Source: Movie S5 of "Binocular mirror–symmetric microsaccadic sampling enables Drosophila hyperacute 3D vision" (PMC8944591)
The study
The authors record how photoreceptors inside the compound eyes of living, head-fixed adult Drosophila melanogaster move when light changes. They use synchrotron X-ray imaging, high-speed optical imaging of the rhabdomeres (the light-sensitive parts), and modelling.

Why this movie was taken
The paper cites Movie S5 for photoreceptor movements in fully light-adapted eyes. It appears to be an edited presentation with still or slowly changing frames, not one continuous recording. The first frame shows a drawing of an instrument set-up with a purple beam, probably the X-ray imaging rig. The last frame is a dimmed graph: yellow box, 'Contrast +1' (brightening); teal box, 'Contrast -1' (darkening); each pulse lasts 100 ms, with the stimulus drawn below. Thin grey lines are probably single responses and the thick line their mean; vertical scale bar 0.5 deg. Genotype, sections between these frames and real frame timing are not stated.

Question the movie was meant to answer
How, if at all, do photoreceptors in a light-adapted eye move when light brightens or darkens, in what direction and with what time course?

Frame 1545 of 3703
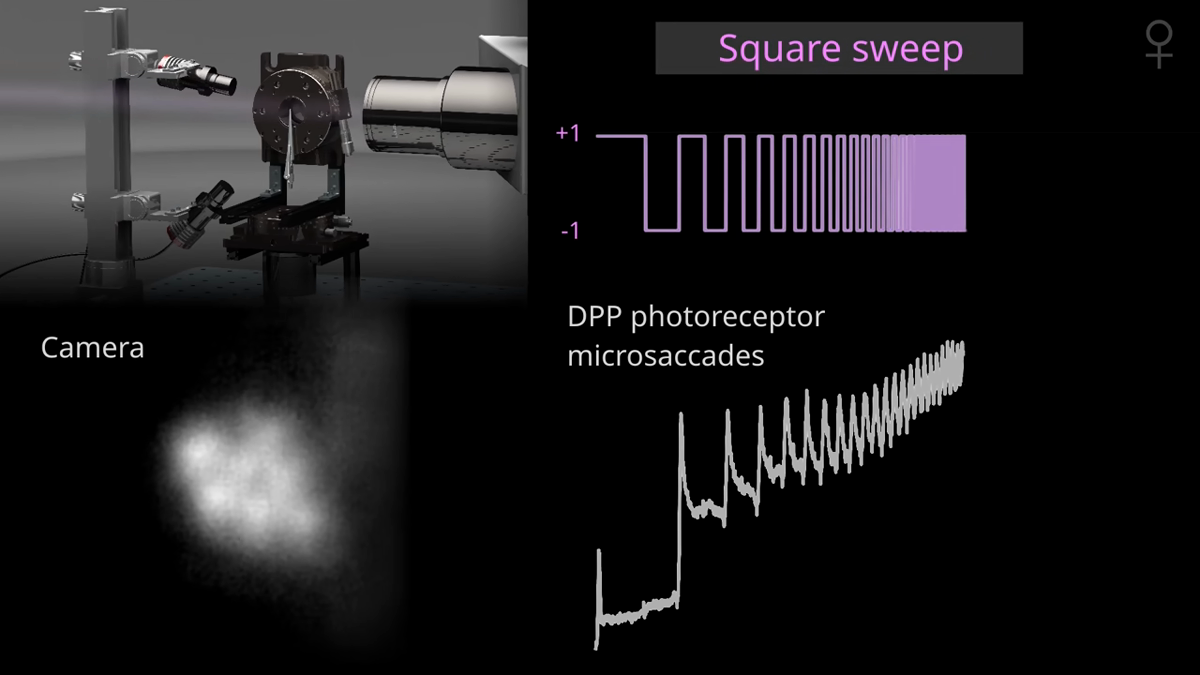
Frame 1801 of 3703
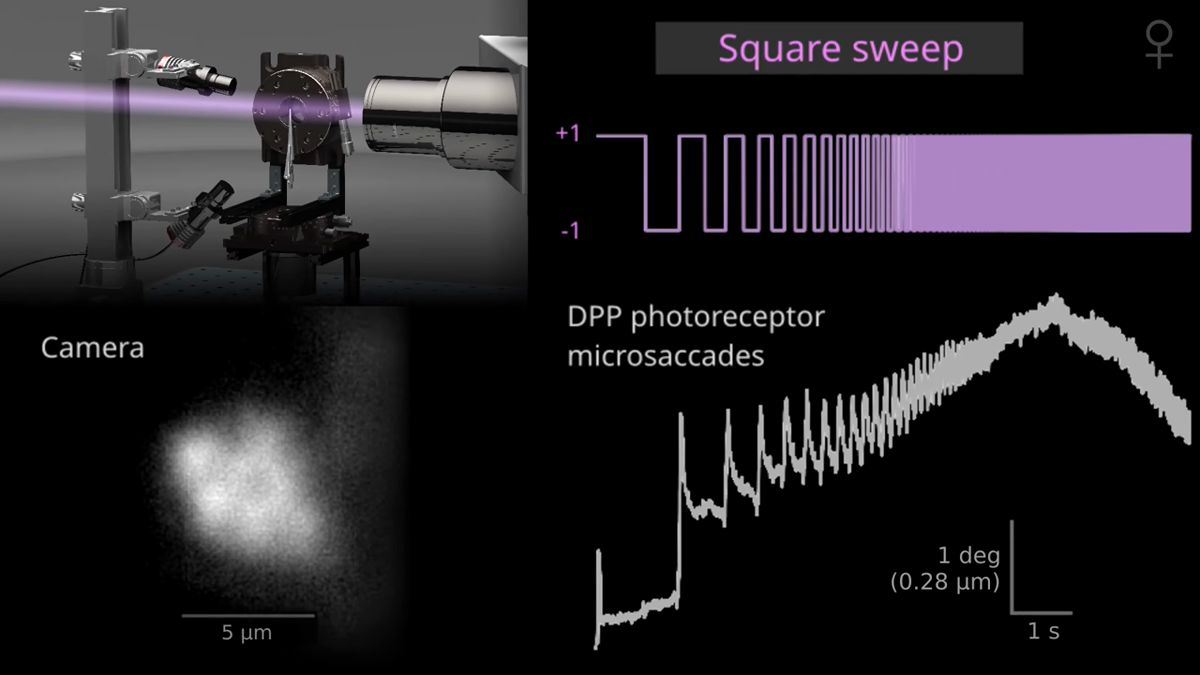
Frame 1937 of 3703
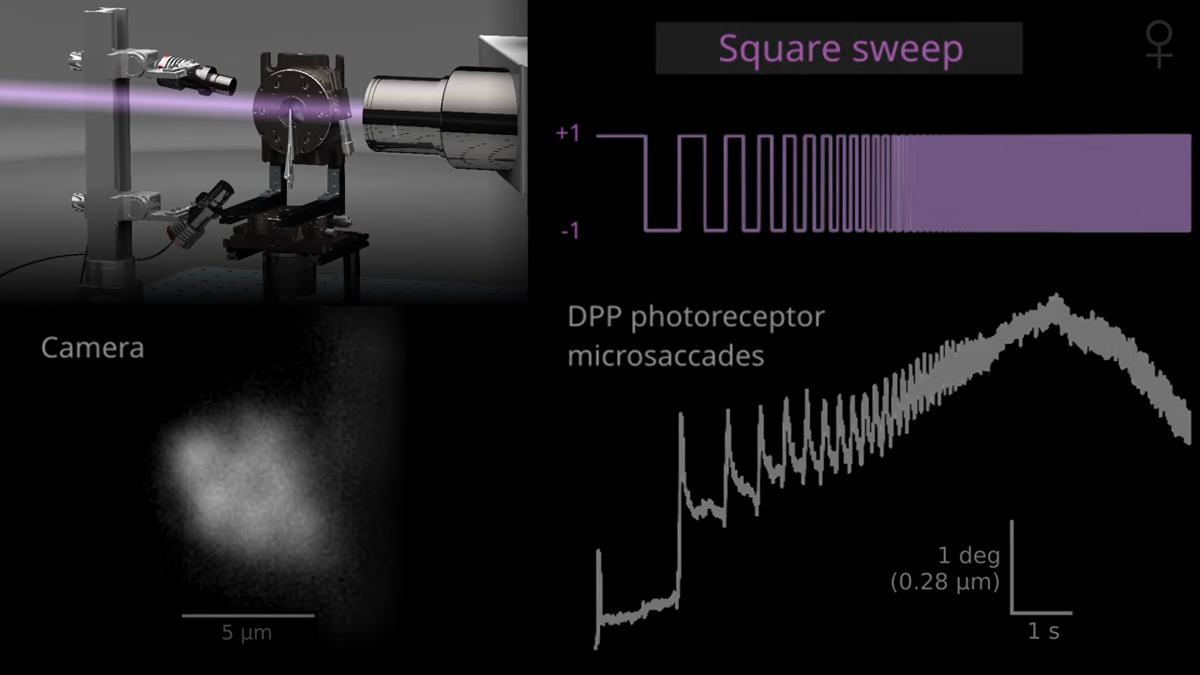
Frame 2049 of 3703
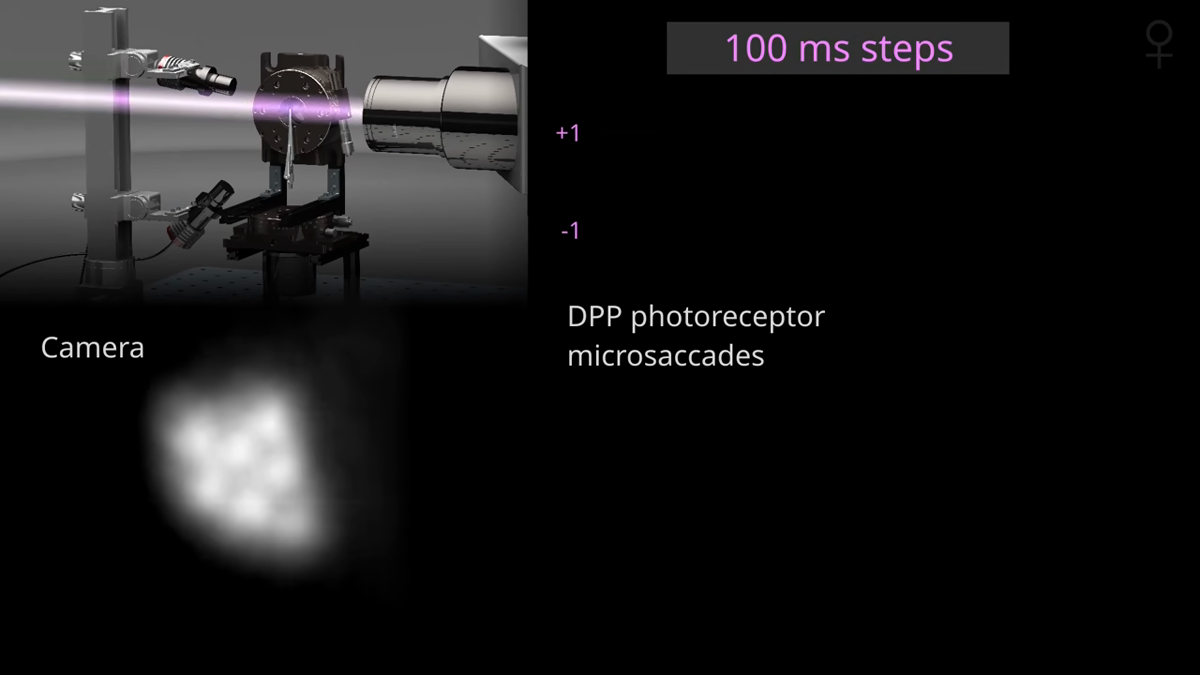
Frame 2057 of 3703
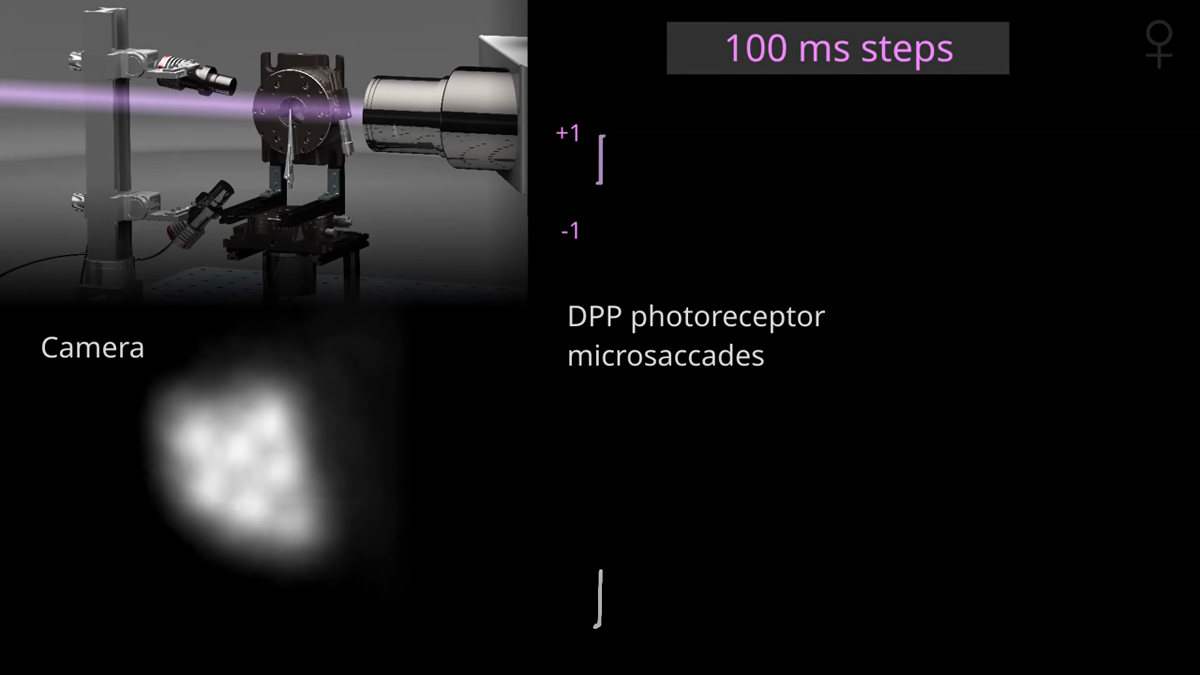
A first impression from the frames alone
Leaving darkness sets the twitch size: doubling the absolute light step barely enlarges it. In the square sweep, the first step from -1 to +1 moves the rhabdomeres about 2 degrees. In the step test, the first return from -1 to mid-level is half that absolute step and follows only 100 ms of darkness, yet it moves them about 1.8 degrees. The opposite half-step, from mid-level to +1, gives only about 0.7 degrees at the opening. These are measured against each section's own scale bar. Phototransduction compresses intensity and microvilli are refractory after use (established). I infer that the twitch follows relative contrast, or the pool of microvilli recovered in darkness, and is near saturation after 100 ms of dark. The comparison crosses recordings that may differ in processing, and the slow shift could add to either jump.

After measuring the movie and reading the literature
Darkness boosts photoreceptor twitches; step-size claim is shaky
In this movie a fly's light-adapted light cells jump most when leaving darkness, which the paper already reports, but the claim that doubling the light step hardly enlarges the jump rests on one jump from each of two recordings, and the paper's five-fly averages show about a twofold difference.

The test this claim needs, a full and a half step after equal darkness in the same eye, is not in the movie and could not be run. The claim compares one jump in one recording with one jump in another.

Light makes fly photoreceptors twitch sideways. The first reader saw that a twitch from darkness to full brightness is about 2 degrees and one from darkness to half brightness about 1.8, and inferred that leaving darkness, not step size, sets the twitch.

The numbers are correct as drawn: 2.06 and 1.76-1.80 degrees, with 0.66 for the opening mid-to-bright step. Tracking the camera image reproduced both traces (r=0.98) at close to the printed 0.28 um per degree.

The comparison is weak. Both sections open with nominally the same upward step, yet it moves the cells 1.04 degrees in one and 0.66 in the other. Dark time is 0.54 against 0.1 s. The identical half step falls from 1.76 to about 0.5 degrees over 24 repeats, so first jumps include a start-up contraction. In Fig. S23 the movie's step record matches the most mobile of five flies, by eye the only one of five with a clearly large first half-step jump. In the five-fly means the full step is about twice the half step, assuming one shared bar. 'Barely enlarges' is therefore largely an accident of the examples shown.

Some evidence goes the other way. At about equal dark time and elapsed time, two full-step jumps are 0.80 degrees and two half-step jumps about 0.68. Normalised to the openers, the half step is not smaller at all, though only 12 of 24 after-dark jumps exceed that opener. A compressive response would explain this. Saturation after 100 ms is not shown: jumps in the square sweep mostly shrink as dark periods shorten, while elapsed time and bright time also change.

The after-dark boost itself is seen in 9 of 9 cycles compared by eye in one record and in the paper's mean. It is already in print: the supplement reports it, says it grows with longer darkness, and attributes it to microvilli recovering from refractoriness. Juusola et al. 2017 found a sigmoidal movement/log-intensity relation; Song et al. 2012 modelled microvillus availability. No cause was tested here. Movies S3 and S4 show no such stimuli in the frames viewed.

Verdict: values confirmed; the step-size claim not established; the core idea is the paper's own.

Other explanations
Contributors overlap, so these do not sum to 1.
(a) Near-saturation of the microvillar pool after 100 ms dark: 0.3. For: time-matched raw ratio about 1.2. Against: in the square sweep jumps shrink as dark time shortens (2.06 deg at 0.54 s, 1.23 at 0.33 s, 0.81 at 0.10 s), though 3 of the 10 successive changes do not fall as expected or reverse slightly and elapsed time and bright time change too. Not tested: microvillar state.
(b) Start-up creep inflates the first jumps: 0.5. For: no return to baseline; 1.76 falls to 0.5-0.8 deg for the identical step. Against: fast transients persist.
(c) Display or scale-bar error in the traces: below 0.05. Against: camera tracking gives 0.28-0.30 um/deg in both sections. The closing averaged plot is different: the movie labels its bar 0.5 deg, Fig. S23C labels what looks like the same plot's bar 0.06 deg; unresolved, and not used for the jump sizes.
(d) Pure absolute-step scaling: 0.1. For: raw means differ about 2-fold. Against: the same mean panels differ about 2.4-fold at their openers; +1 from mid-level gives far less than the equal absolute step from dark.
(e) Different effective light or eye position between preparations: 0.3 as the cause of differing openers; not testable.

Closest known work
Nearest: PMC8944591 itself (opened): same data, same after-dark boost, same refractory-microvilli explanation. Left as new: only the full/half-step comparison, which is not established.
PMC5584993, Juusola et al. 2017 (opened): rhabdomere displacement follows a sigmoidal displacement/log-intensity curve, so sub-proportional growth with a twofold intensity rise is expected; voltage responses largest to positive bursts on a dark background; dark intervals rescue refractory microvilli. Differs: 10-ms flashes after dark or background adaptation, not +/-1 steps.
PMC3420010, Song et al. 2012 (opened): microvillus availability (100-200 ms refractory) sets the bright-step transient; current and voltage, not movement.
PMC8894348 (opened): the imaging method; states that dynamics differ for increments and decrements, without this comparison.

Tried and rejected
FFT cross-correlation with a tight crop gave half the expected scale in the step section (0.144 um/deg) but failed its known-shift control; gradient tracking with a wider box passed and gave 0.30, so a scale-bar error in the traces was rejected. Two tracking runs gave an error or no output. A trough search over the whole interval mixed creep into later jumps, so a local window was used. Reading only the line's bottom edge underestimates peaks. Isolating the later 0 to +1 bumps on the full trace failed at this resolution. Literature searches found no dark-duration by step-size study of these movements.

